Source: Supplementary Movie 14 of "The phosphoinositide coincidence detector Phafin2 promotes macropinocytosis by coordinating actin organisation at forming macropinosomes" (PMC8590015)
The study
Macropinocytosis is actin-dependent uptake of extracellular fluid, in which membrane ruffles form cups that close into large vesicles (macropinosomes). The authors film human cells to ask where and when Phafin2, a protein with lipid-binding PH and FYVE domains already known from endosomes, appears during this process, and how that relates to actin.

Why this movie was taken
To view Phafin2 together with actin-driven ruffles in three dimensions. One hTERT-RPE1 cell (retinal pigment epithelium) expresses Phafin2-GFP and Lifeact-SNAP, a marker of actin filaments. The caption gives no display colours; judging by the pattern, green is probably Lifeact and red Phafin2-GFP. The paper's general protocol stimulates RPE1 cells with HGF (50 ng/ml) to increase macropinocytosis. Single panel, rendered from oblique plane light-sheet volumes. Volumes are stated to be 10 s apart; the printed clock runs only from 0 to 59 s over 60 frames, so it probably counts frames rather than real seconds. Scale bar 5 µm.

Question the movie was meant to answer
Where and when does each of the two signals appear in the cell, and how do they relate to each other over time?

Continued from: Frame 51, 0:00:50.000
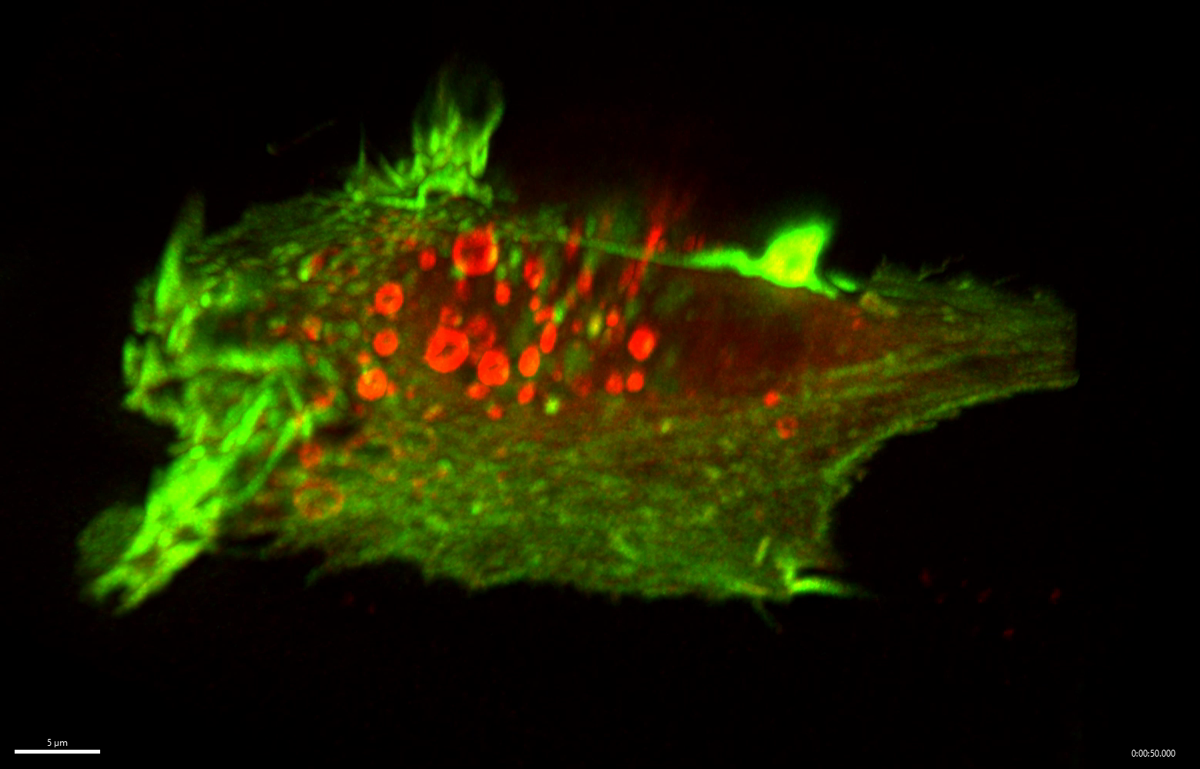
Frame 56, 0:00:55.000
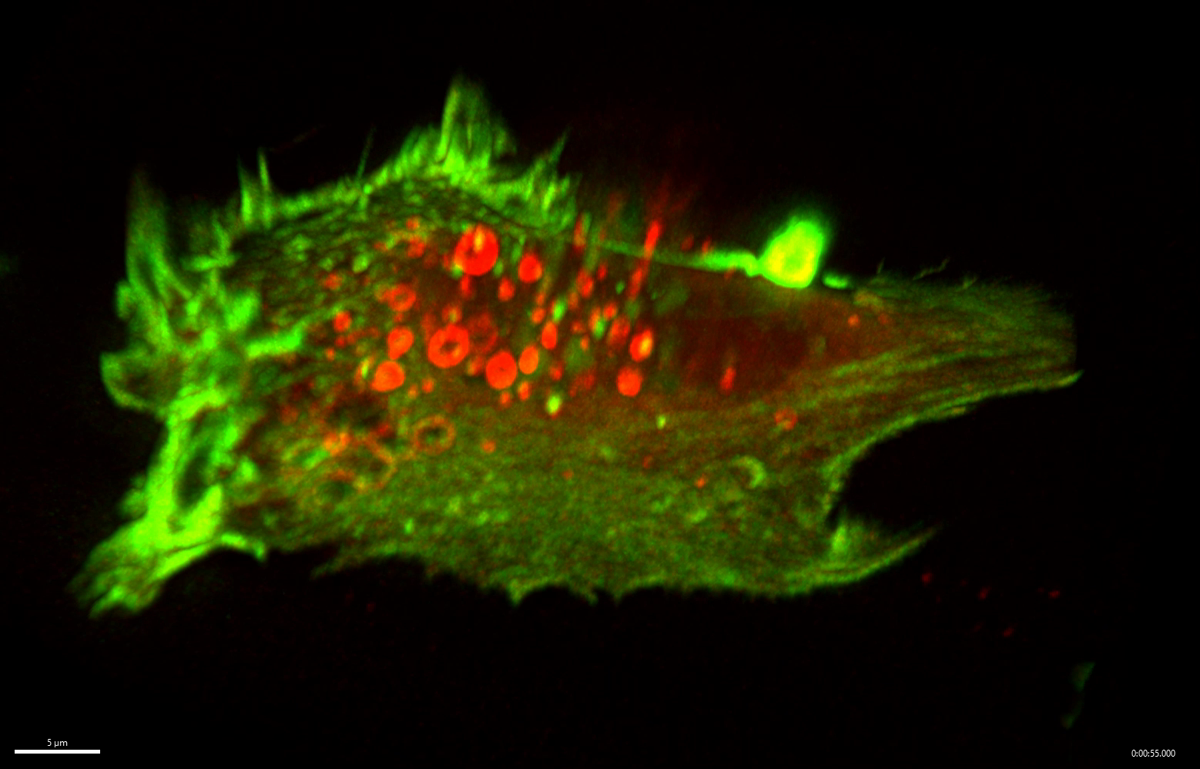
Phafin2 returns to the young macropinosomes behind the front, now with little actin on them. In about 50 s at the stated interval, the overlying ruffle blade clears and re-exposes the persistent dark lumen, 3-4 µm wide. Its irregular Phafin2 rim strengthens by about a third over several volumes before partly blurring. Beside it, the small neighbour's ring roughly doubles in contrast at a steady 2 µm width. Both compartments were coated earlier, while actin was leaving, and then dimmed, so this looks like a second loading. In RPE-1 cells, second-phase Phafin2 marks macropinosomes that have become endosome-like (PMC8325962), where FYVE domains can bind PI3P; no lipid probe tests that here.

The earlier 2.5 µm ring disappears within one volume; it may have shifted into the cluster or collapsed, perhaps into a short-lived Phafin2 patch nearer the margin.

A compact Lifeact ball appears inside a ruffle loop for two volumes and vanishes, leaving no clear Phafin2 ring. A Lifeact crescent on the rear body also lacks a Phafin2 coat.

Deeper in, two small vesicles become one larger vesicle, probably by fusion. An outlying vesicle jumps nearly 3 µm back toward the cluster, probably along microtubules.

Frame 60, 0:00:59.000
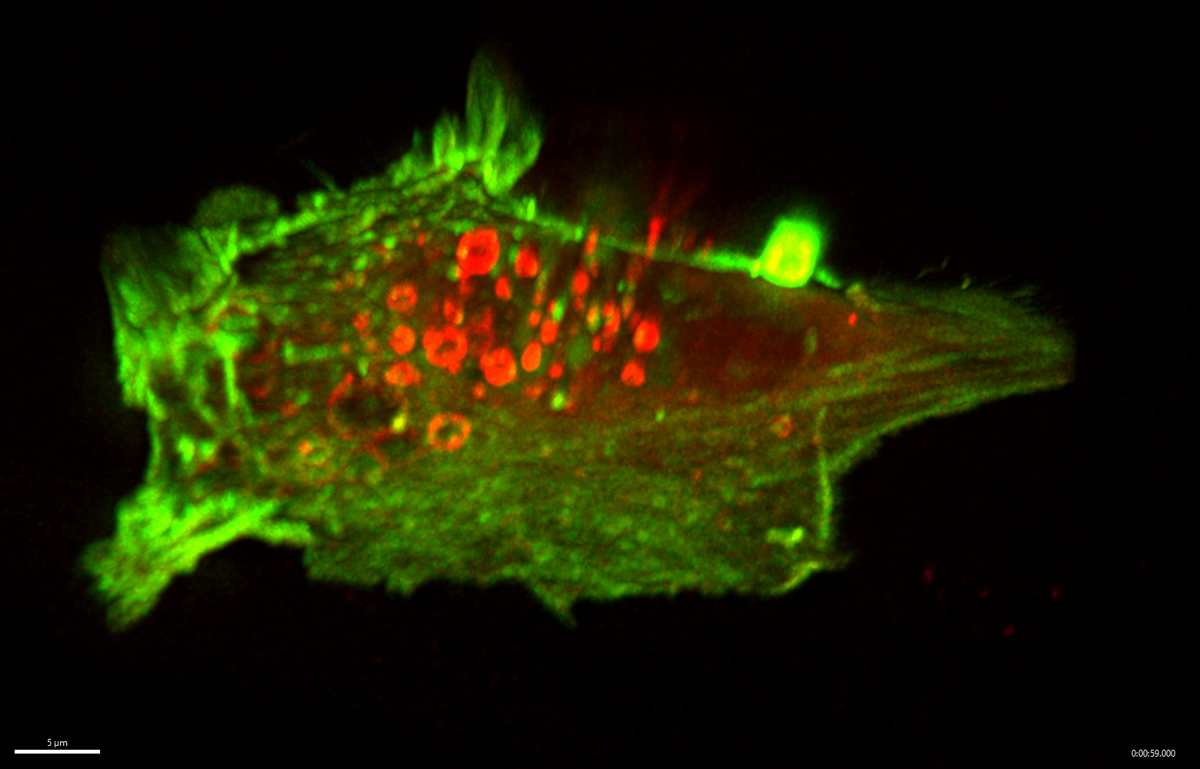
The young compartments behind the front keep maturing with little actin around them. Over about 40 s at the stated interval, the large lumen rounds to about 4 µm. Phafin2 outlines most of its rim unevenly, strongest as an arc on the ruffle side, while Lifeact spots remain on the inward rim. Its smaller neighbour keeps its size, but its Phafin2 ring doubles in contrast again as it moves nearly 1 µm inward, which strengthens the case for a second loading. The adjoining lower outline fragments, leaving a smaller, fainter ring nearby.

At the broad end, heavy blades give way to thinner strands and a ribbed sheet, with faint Phafin2 arcs behind them. The rear corner withdraws about 5 µm, mostly in one volume, and the nearby Lifeact crescent fades without a Phafin2 coat.

Across the movie, Lifeact marks ruffles and candidate cups. Phafin2 first coats a compartment while its actin is leaving, weakens, then builds up again deeper in with little actin; the smaller neighbour shows this sequence most clearly, and the large compartment more modestly. Cup closure was never resolved, so recruitment cannot be timed against it.

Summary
The RPE1 cell keeps rebuilding its Lifeact-rich ruffles, probably through branched-actin turnover, while Phafin2 marks compartments inside. At clock 0 it already holds a cluster of round, Phafin2-coated vesicles, most of them with little actin. Sheets spread and fold back within about 30 s at the stated interval, and ruffling shifts between the broad end and flanks (0-29). Many candidate cups vanish without leaving a coated vesicle. Other compartments behind the front load Phafin2 slowly: crumpled outlines become round, bright rings and move inward (8-35). The clearest handover comes at 32-44, when a Lifeact loop gains Phafin2 along its arch within one volume (40), then loses actin, leaving a nearly complete Phafin2 ring about 4.5 µm long. That compartment persists: its coat fades by half (44-48), then partly returns (51-59), while a smaller neighbour dims and then becomes bright. Most deep vesicles keep their coats throughout, roughly ten minutes if volumes are 10 s apart, although one large vesicle fades late (44-59).

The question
The movie answers this largely. Lifeact marks ruffles, cup walls and body bundles; Phafin2 marks internal vesicles and is not evident on most spreading ruffles. The usual order is actin first, then Phafin2, with overlap. At the best site, Phafin2 covers the arch at 40 while Lifeact is dense, and rim Lifeact has fallen by more than half by 44. Phafin2 then weakens and returns, with little actin on the rim (48-59). Slower loading with little actin is seen at 20-37. Actin can also lie beside a coated compartment (37, 50). Cup closure is never resolved, and depth overlap could mimic contact, so recruitment cannot be timed against sealing. The display-colour assignment is inferred.

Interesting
Phafin2 appears to load twice. The loop-derived compartment and its neighbour are each coated as actin leaves, dim, and regain Phafin2 deeper in (40-59); a beaded compartment also brightens, dips and brightens (13-35). I am fairly sure for the small neighbour, less so for the large one, which an actin blade partly hides at 49-50. Other work in RPE-1 cells reports binding directly after scission and again on endosome-like macropinosomes (PMC8325962). A sealing reporter and a PI3P probe in the same volumes would place both phases against closure and lipid change.

Young Phafin2 compartments often look crumpled or branched before some round up (10, 25, 32). Actin may squeeze them, and a companion single-plane film shows coated vesicles buckling among actin; some may instead be tubulating endosomes. I am sure of the shape change, not its cause. Fluid dextran would identify macropinosomes; acute Arp2/3 inhibition after uptake would test actin's role.

Coated vesicles probably fuse (41, 55), and some travel micrometres in either direction (41, 51), keeping Phafin2. Mature macropinosomes may therefore mix contents and move on microtubules. I am moderately sure of movement, less of fusion. Two-colour sequential dextran pulses would test mixing; nocodazole would test the microtubule role.

